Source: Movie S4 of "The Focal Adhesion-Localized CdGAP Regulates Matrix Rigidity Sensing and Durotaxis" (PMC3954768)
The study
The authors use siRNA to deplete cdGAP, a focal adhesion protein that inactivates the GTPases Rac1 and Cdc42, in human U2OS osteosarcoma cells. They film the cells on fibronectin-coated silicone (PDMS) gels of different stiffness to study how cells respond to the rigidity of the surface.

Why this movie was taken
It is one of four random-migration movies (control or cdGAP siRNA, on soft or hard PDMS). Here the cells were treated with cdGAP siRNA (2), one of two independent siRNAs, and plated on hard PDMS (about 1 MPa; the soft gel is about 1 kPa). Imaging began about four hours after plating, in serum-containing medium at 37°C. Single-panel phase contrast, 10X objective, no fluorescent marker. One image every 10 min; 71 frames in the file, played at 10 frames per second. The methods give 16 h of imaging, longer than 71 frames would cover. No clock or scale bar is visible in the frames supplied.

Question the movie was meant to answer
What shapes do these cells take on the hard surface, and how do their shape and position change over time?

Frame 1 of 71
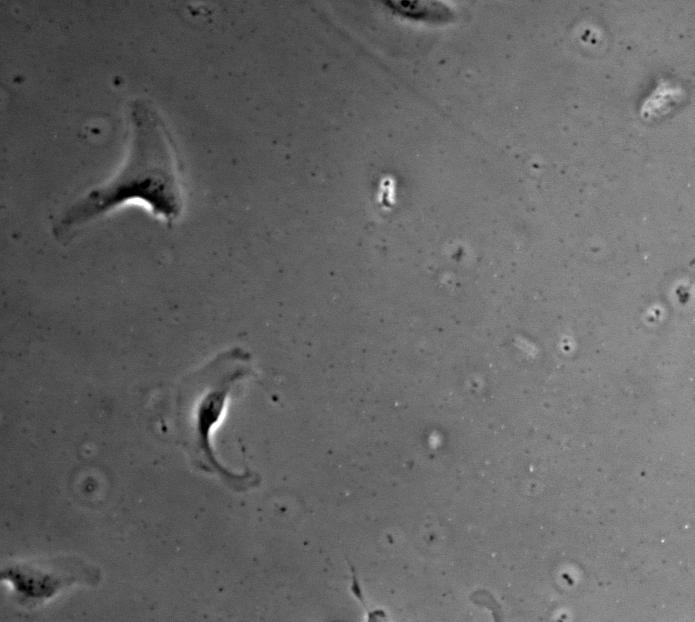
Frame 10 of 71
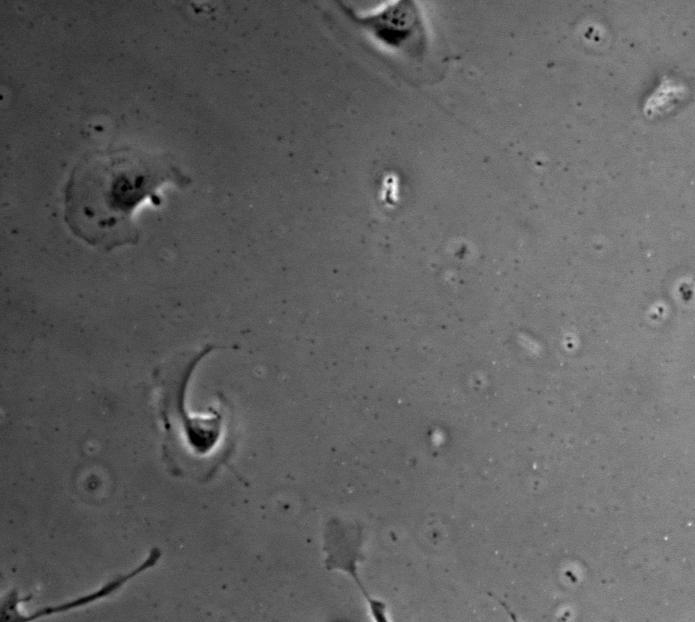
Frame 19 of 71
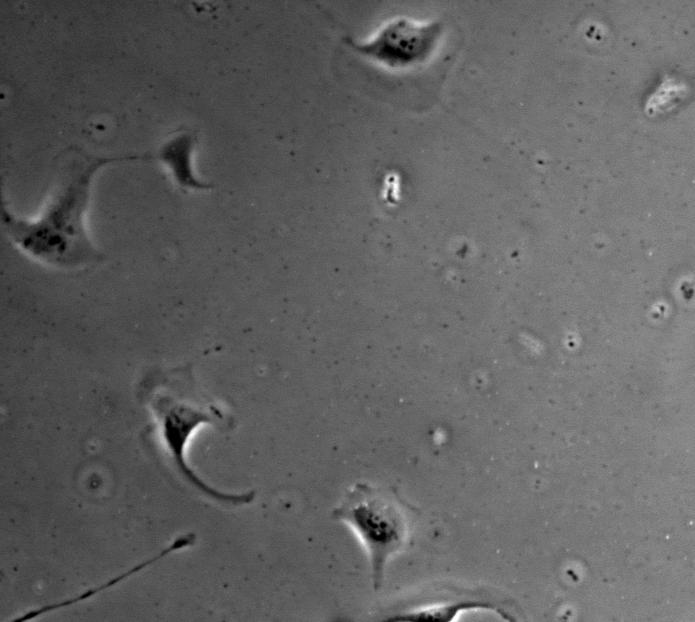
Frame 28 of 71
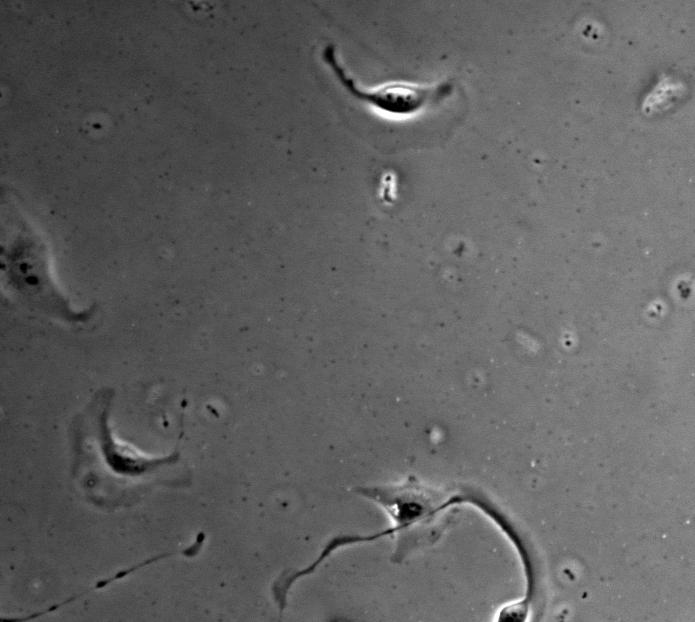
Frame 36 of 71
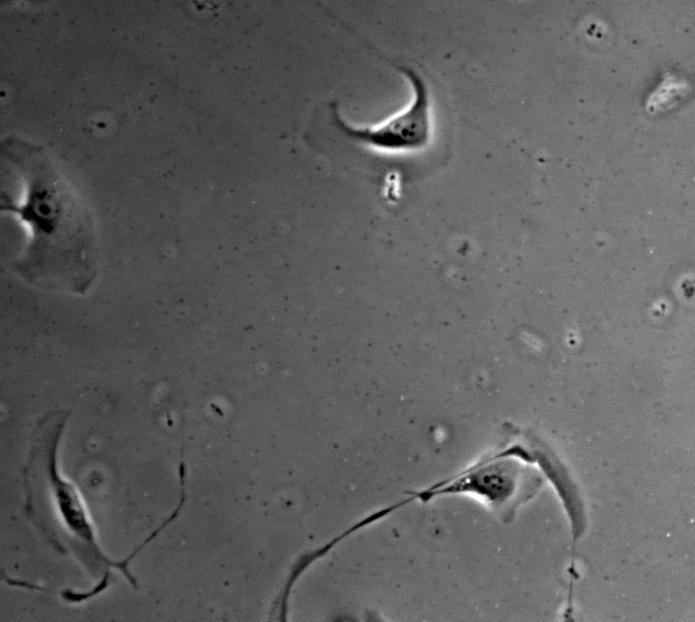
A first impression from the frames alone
The rear concavity turns the same way round in two cells, suggesting handed (chiral) repolarization. Frames: the upper-left cell's concave rear faces down (1), right (3), up (5), left (7), down (9), then right (11), more than one full counterclockwise turn in about 100 min. The top cell repeats the order far more slowly: up (36-42), left (45-47), down (53-56), right (60-65), one turn over about 5 h, by closing and reopening concavities. The field-edge cell goes from left (36) to down (41-42), the same direction, and later opens upward to the right (55). The notes treated these as separate reorientations. Knowledge: spread cells on adhesive islands can show handed actin swirling. Inference: the next front may be biased to one flank, so 'random' turning has a handedness. Against this, the first crescent cell wobbles without rotating, the lower cell seems to turn both ways between frames 57 and 63, and only two or three cells support it.

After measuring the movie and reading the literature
Crescent cells pivot both ways, with no handedness
One cell lacking cdGAP swings its hollow rear edge through more than a full counterclockwise turn in under two hours, but a neighbour in the same movie swings almost as far clockwise, so these movies give no evidence of a preferred turning direction.

The movie shows crescent-shaped U2OS cells lacking cdGAP; the hollow rear edge marks where a cell is retracting. The first reader saw this rear turn counterclockwise in two cells, with a partial echo in a third, and proposed handedness.

The test this needs, signed turning over many cells, could not be made fully reliable. One automated measure missed the known turn but leaned counterclockwise, in 8 of 9 depleted tracks. The authors' own tracks in the durotaxis movie S10 also end net counterclockwise, 3 of 3. A second measure with more tracks found net counterclockwise turning in 20 of 49 depleted and 35 of 77 control tracks, with every interval around zero; it got the sign of one control turn right and the other wrong. A weak bias is therefore open.

What was seen is clearer. One of the three named cells holds up fully: the upper-left rear advances about 427 degrees counterclockwise in 100 minutes with no reversal. The ruffling front runs round ahead of it. The top cell faces the stated directions in order, but it loses its rear or holds two at once in between, and jumps both ways just before. The field-edge cell goes from left to down, then to upper-left.

A strict rule fails in the same movie. A lower-right cell turns about 93 degrees counterclockwise, then about 326 clockwise in 110 minutes. Contact with a neighbour may add to this, but about 100 degrees come first. Of the two measured large pivots, one goes each way. On soft gel, one depleted cell turns counterclockwise and its neighbour clockwise. In S10, one depleted cell swings its rear clockwise and later counterclockwise. Mirroring cannot matter, because both senses share one file.

The best explanation is non-handed pivoting: a lamellipodium spreads round whichever flank is stronger while the other retracts. That excess Rac1 activity causes it is untested, and controls were not searched frame by frame, so a need for cdGAP loss is untested too.

The paper already says these crescents 'changed rapidly over time', plots looping tracks and shifting outlines, and reports lower directionality near the rigidity border. Figure S1 adds nothing on turning. Known cell chirality concerns internal swirling or nuclear rotation with a consistent direction.

What remains new is small: single cells can pivot through about a full turn, either way. It is not evidence of chirality.

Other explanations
1. Fixed CCW handedness (the reader's). For: upper-left cell; net order in the top cell. Against: CW pivots in 1 of 2 measured S4 cells and 1 of 2 cells followed in S3, and both senses in the S10 cell. About 3-5%.
2. Weak CCW bias. For: 8 of 9 depleted tracks in the failed measure, 3 of 3 author tracks in S10. Against: 20 of 49 depleted tracks in the better but imperfect measure. Needs hand-scored blind tracking of many more cells. About 15%.
3. Contact or debris steering. Likely for part of the lower-right turn and possible for the top cell at f43-47 (a debris particle); the S3 pair also touch. Does not explain the isolated upper-left cell.
4. Sampling illusion. Excluded for the upper-left cell (all frames seen); contributes to the top and field-edge cells.
5. Mirrored image. S10 labels read normally, but camera mirroring is untestable; irrelevant because both senses occur in one file.
6. Drift or repeated frames. Debris stays put; minimum frame difference 4.41.

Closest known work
Nearest: PMC3954768 (source, opened): same cells, rapid shape change and low directionality; no handedness measured.
PMC9922260 (opened): anti-clockwise actin swirling in human fibroblasts on islands, reversed by profilin 1 knockdown or latrunculin A. Differs: confined cells, internal fibres, consistent direction.
PMC12387757 (opened): Caco-2 nuclei rotate clockwise, no counterclockwise case; migrating cells excluded.
PMC5039689 (opened): fan-shaped keratocytes; persistence rises with matrix rigidity; the passages read do not treat turning sense.
PMC6432717 (abstract only): chiral swirling in confined fibroblasts.
Left as new: only the description that single cdGAP-depleted crescents can pivot 300-430 deg in under two hours, in either sense. Eight open-access searches found no such report; that is not proof of absence.

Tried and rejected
Whole-cell dark-to-bright vector: contaminated by thin halos. First segmentation failed. Hull-defect tracking: failed the positive control, but its CCW lean (8 of 9 depleted tracks) is reported as adverse. Local halo normal: frames with the wrong edge dropped after looking at the overlay; the script's printed totals are not valid and turns were re-summed from valid frames; nuclear seeds placed by eye. Concave-rear tracking of six movies: right sign for one control turn, wrong for the other, so its null is weak. Author tracks come from coloured pixels and are noisy.

